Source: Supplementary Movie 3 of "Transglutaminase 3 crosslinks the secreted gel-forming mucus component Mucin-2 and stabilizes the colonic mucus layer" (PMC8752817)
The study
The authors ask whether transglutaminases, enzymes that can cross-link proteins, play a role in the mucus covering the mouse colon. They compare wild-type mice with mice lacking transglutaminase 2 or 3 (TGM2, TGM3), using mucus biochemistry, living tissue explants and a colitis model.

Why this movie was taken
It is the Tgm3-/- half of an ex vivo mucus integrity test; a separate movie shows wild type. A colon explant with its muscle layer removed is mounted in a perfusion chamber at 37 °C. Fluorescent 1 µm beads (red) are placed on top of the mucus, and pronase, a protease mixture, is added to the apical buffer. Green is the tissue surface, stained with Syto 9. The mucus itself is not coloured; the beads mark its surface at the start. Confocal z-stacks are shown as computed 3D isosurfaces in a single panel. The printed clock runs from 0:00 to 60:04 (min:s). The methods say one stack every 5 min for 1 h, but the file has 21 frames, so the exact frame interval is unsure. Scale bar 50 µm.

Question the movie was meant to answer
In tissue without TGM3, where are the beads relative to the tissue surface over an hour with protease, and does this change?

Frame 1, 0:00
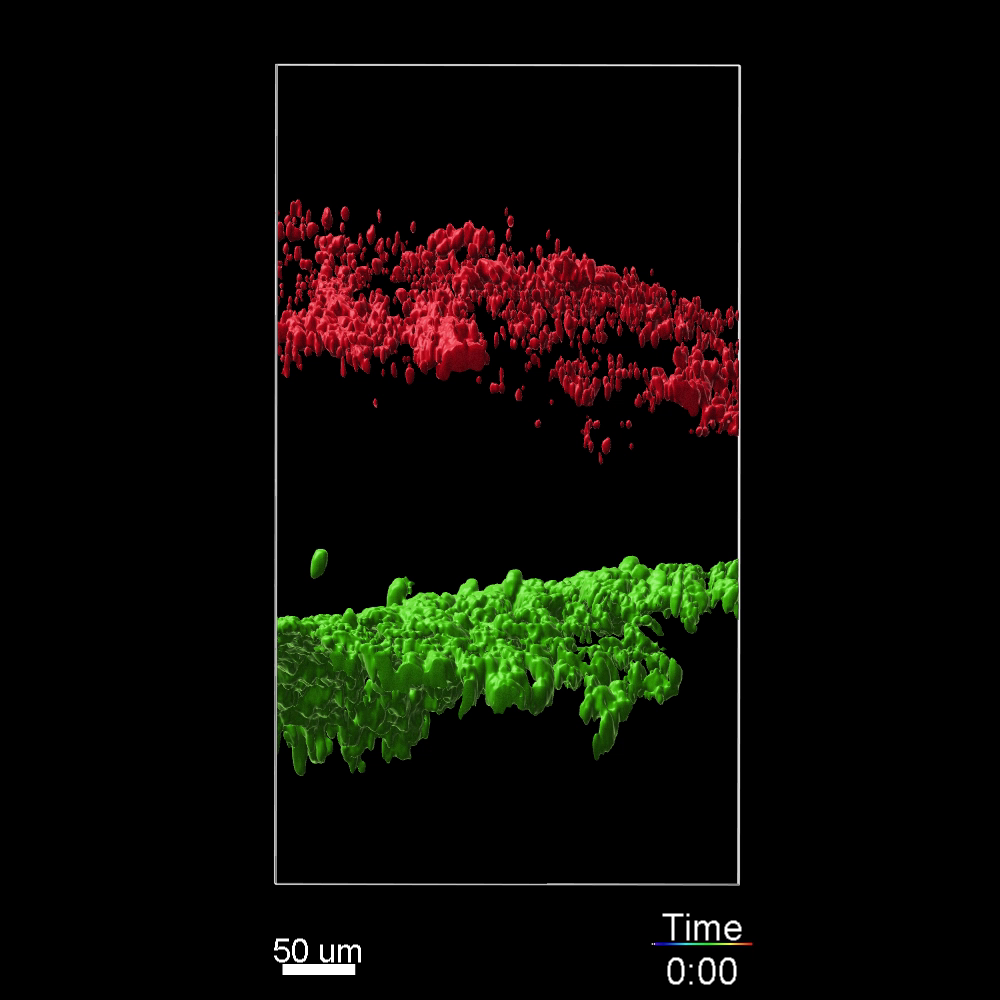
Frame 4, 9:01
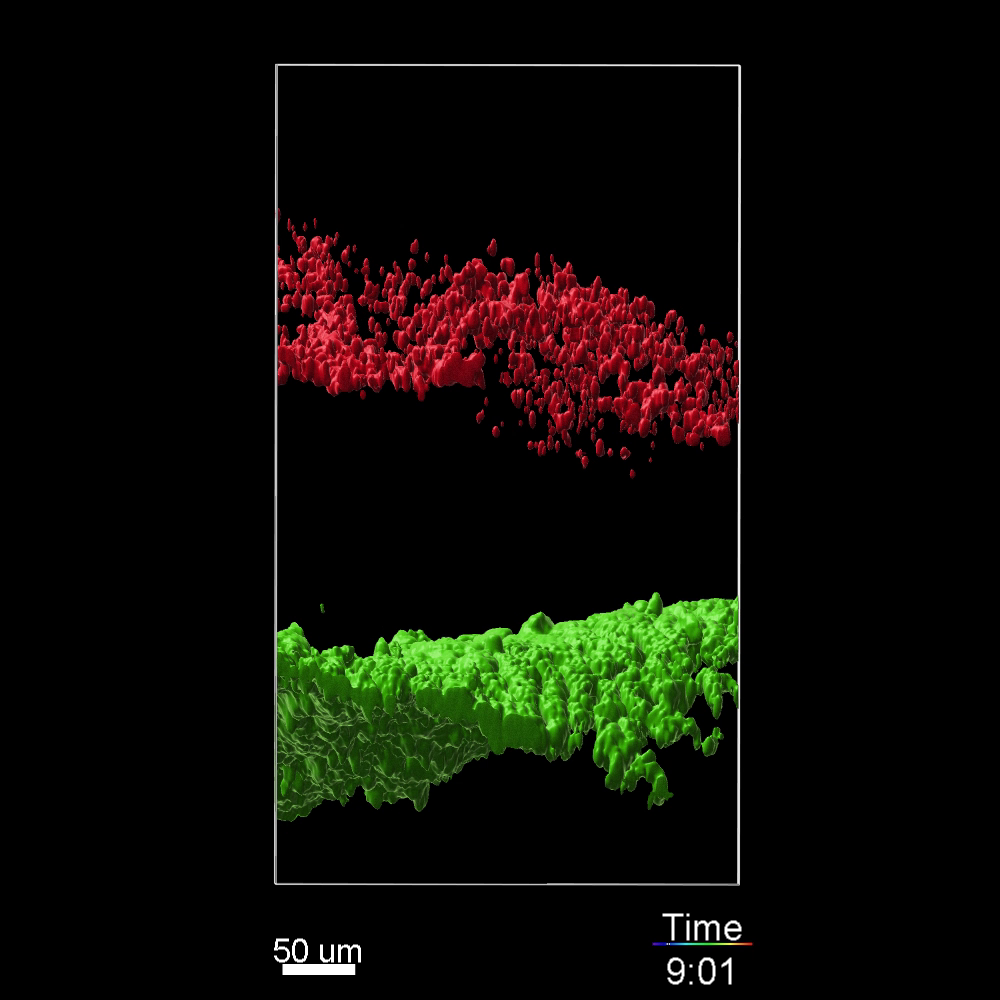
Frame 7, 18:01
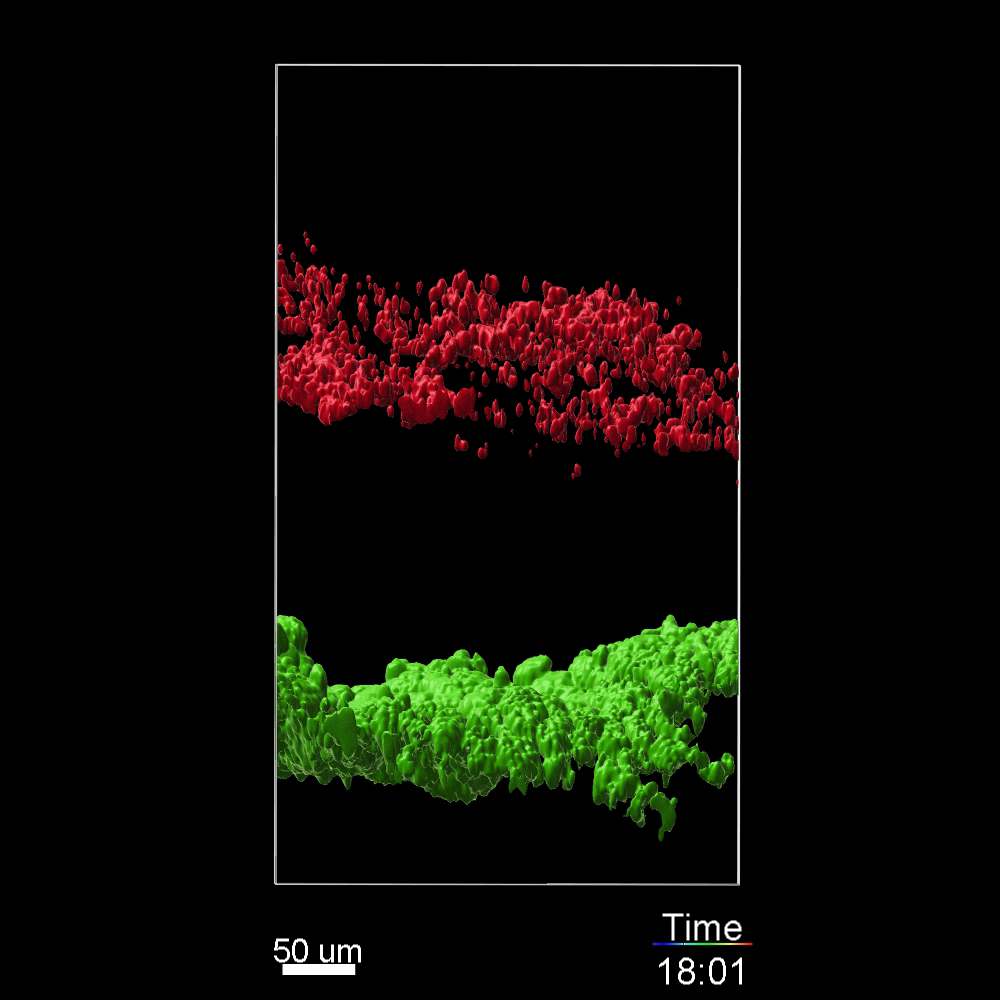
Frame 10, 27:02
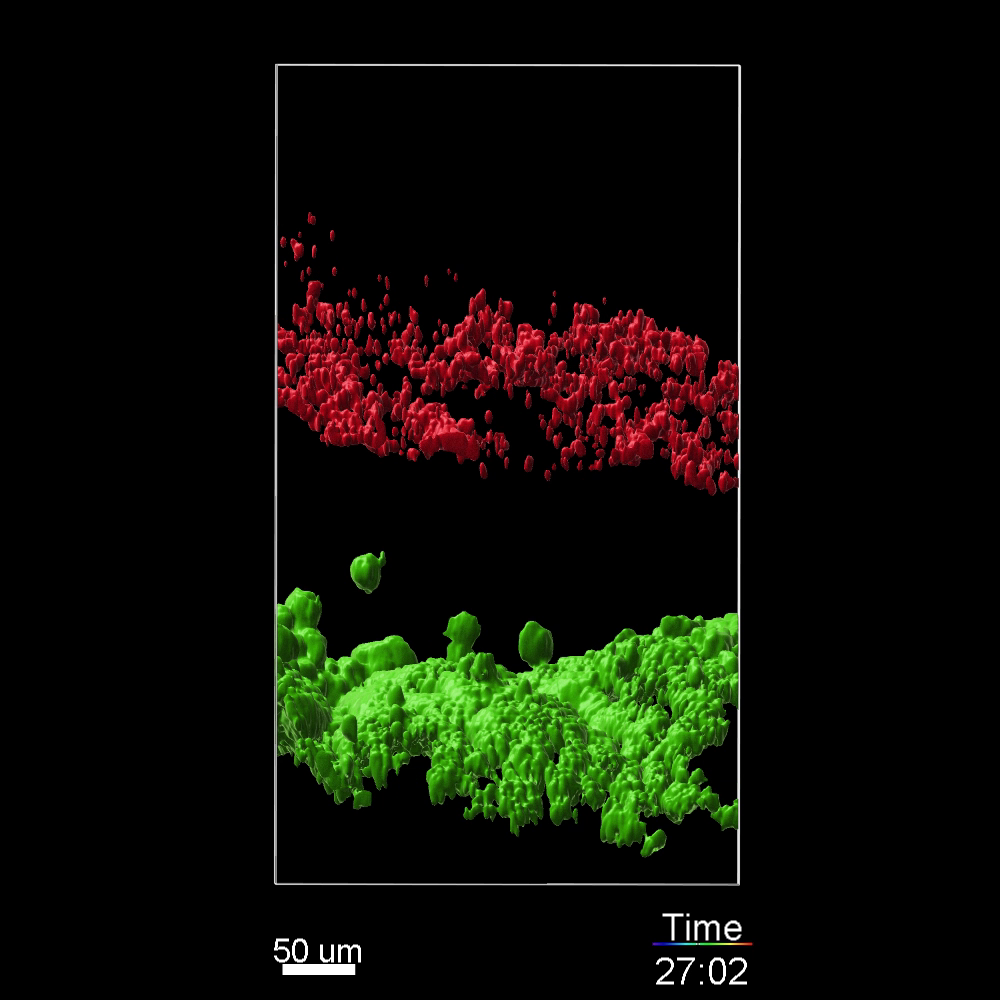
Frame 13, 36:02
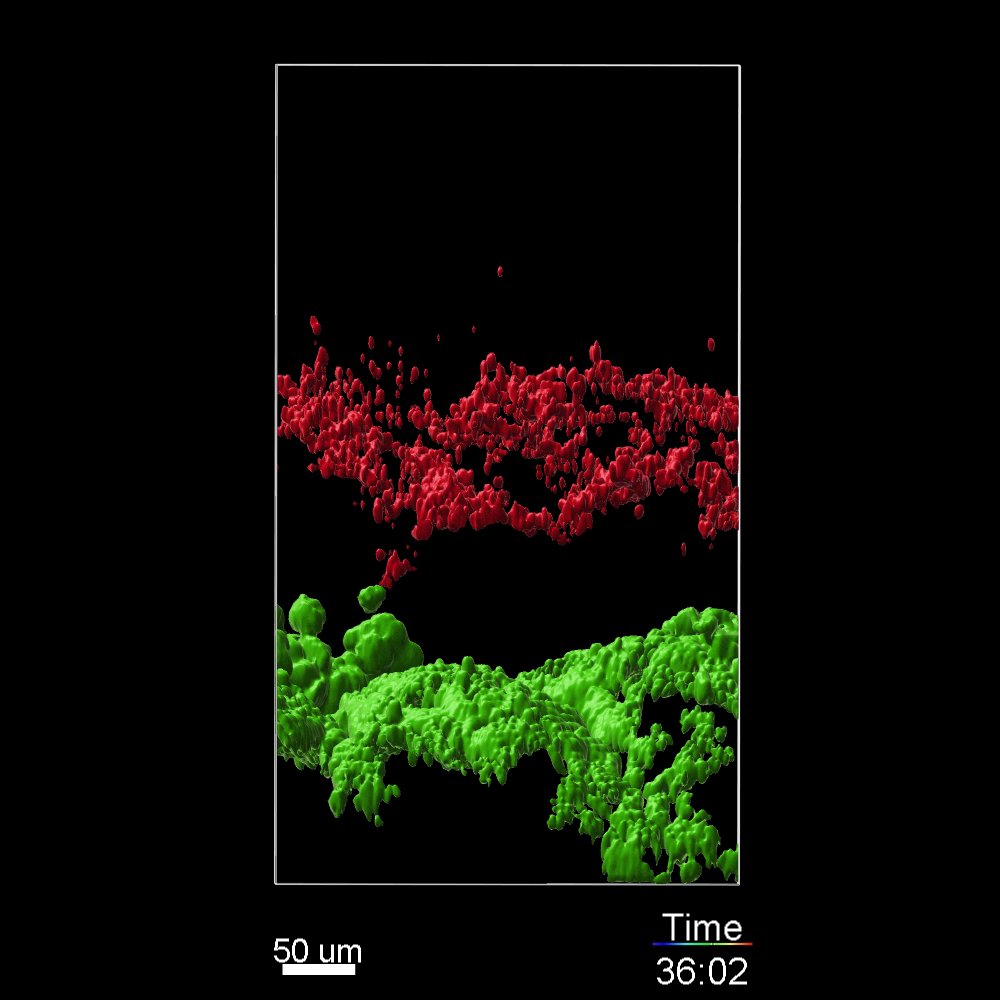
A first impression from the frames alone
Long resistance followed by accelerating, threshold-like loss of the layer. Seen: separation is kept or widened to 18 min, closes modestly by 27 min, clearly by 36 min, then the sheet breaks up within about 9 min. Inference: cuts may accumulate until the network loses connectivity, so TGM3 may set the number of cuts tolerated rather than a steady erosion rate. Slow pronase entry or a shear event could give the same curve. The shape of the failure may be more informative than an end-point bead distance.

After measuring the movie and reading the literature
Mucus layer holds, then thins ever faster
In one mouse colon sample lacking TGM3, beads resting on the mucus kept their distance from the tissue for about 20 minutes of protease treatment, then sank faster and faster and disappeared from view, a curve the source paper already plots.

What cannot be tested comes first: there is one Tgm3-/- explant, no protease-free Tgm3-/- movie, no protease tracer and no mucus label. The cause of the curve is therefore inferred.

The beads mark the top of the mucus at the start, so their height above the tissue stands in for its thickness. In this one explant the first reader's time course is right. The gap is 188 µm at the start, 211 µm at 15-18 min, 185 µm at 27 min, 142 µm at 36 min and 70 µm at 45 min. Bead area is unchanged to 36 min, then falls to 31% by 45 min and 9% by 51 min. The one wild-type movie, whose gap starts thinner and is not matched, keeps 145 µm or more after 15 min and 96% of its bead area.

Early 'resistance' has two ordinary contributors. The tissue outline sinks about 53 µm in 15 min, the beads about 31 µm. And untreated mucus of both genotypes grows near 2-2.5 µm/min in Supplementary Fig. S4a, similar to the early gap gain of about 1.5 µm/min. Growth could hide early erosion.

A steady straight-line fall is rejected, but whether loss is smooth or kinked is not settled. To 36 min a kink at 19 min fits better; to 39-45 min smooth acceleration does; the left third prefers a kink throughout. The 19 min kink coincides with the end of tissue sinking. The curve thus neither shows nor excludes a threshold.

Break-up comes with a sideways slide of the bead sheet, from 12 to about 35 px per frame between 33 and 42 min. The wild-type beads also slide, more slowly and without loss, and Fig. 2e draws the buffer flow beneath the tissue. Sliding alone is therefore not a sufficient cause. Late bead descent, about 11 µm/min, exceeds my settling estimate for a single bead, 2.6 µm/min.

The source paper already plots this curve in Fig. 3i: about 195-235 µm to 30 min, then 139, 99, 85 and near zero. It correlates 0.97 with mine, although the 18 min and final values differ. The text reports progressive thinning and washed-away beads. The nearest other paper opened, on EatA, saw beads settle in clusters and float away in the same assay. What is left as new is only the idea that TGM3 sets how many cuts are tolerated, which remains untested. Pronase dose, labelled protease and protease-free Tgm3-/- controls would separate it from slow entry and growth.

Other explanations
These can overlap; odds do not sum to one. None can be tested in this movie.
1. Cuts accumulate until connectivity is lost, with TGM3 setting the number tolerated (first reader): about 12%. For: plateau then loss; hinge preferred to 36 min and in the left third. Against: smooth acceleration preferred for the mean over 39-45 min; regions turn at different times, 17-28.5 min; no dose or fragment data.
2. Slow pronase entry delays thinning: about 25%. For: would give a delay. Against: nothing measures entry.
3. Ongoing mucus growth masks early erosion: about 30%. For: Supplementary Fig. S4a shows growth near 2-2.5 µm/min in both genotypes without pronase; the early gap gain, about 1.5 µm/min, is of that order. Against: growth under pronase was not measured.
4. Shear or handling event causes the break-up: about 20%. For: slide accompanies bead loss. Against: thinning starts earlier; Fig. 2e draws the buffer flow beneath the tissue, with none drawn on the mucus side; wild type slides without loss.
5. Tissue motion shapes the plateau: partly true (53 µm sinking), and wild type shows it too.
6. Loose single beads settling: 5%. Stokes estimate 2.6 µm/min against about 11 µm/min late; clusters could settle faster.

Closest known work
PMC8752817 (source; passages and figures opened): same data and curve. Left over: only discussion of the curve's shape.
PMC12775068 (EatA, 2025; passages opened): nearest other paper. Same bead/Syto9 assay and violin plots; protease lowers bead distance in MUC2-humanised mice and beads 'settle in clusters and float away'; wild-type mouse mucus unaffected. Differs in protease and genotype; described as rapid, no delay noted in passages read.
PMC3656315 (RgpB; passages opened): MUC2 cleavage; no thickness time course in passages read.
PMC5434857 (StcE; search opening only): inner mucus layer reduced.
Searches on threshold loss of degrading networks returned no mucus match; such loss in gels is general knowledge, not checked.

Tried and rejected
Straight-line thinning to 45 min: rejected. Clear preference for smooth curve over kink: withdrawn, as it depends on the fit window and region. Shed cells raising the outline as the cause of the fall: rejected, persists after filtering. Tissue rising to meet beads: only partial, beads drop about 188 µm in the box by 45 min. Sideways slide as sufficient cause of bead loss: weakened, wild type slides too. Single-bead settling: too slow. Repeated frames: none. Tracking after 45 min (r 0.29 or less) not used.

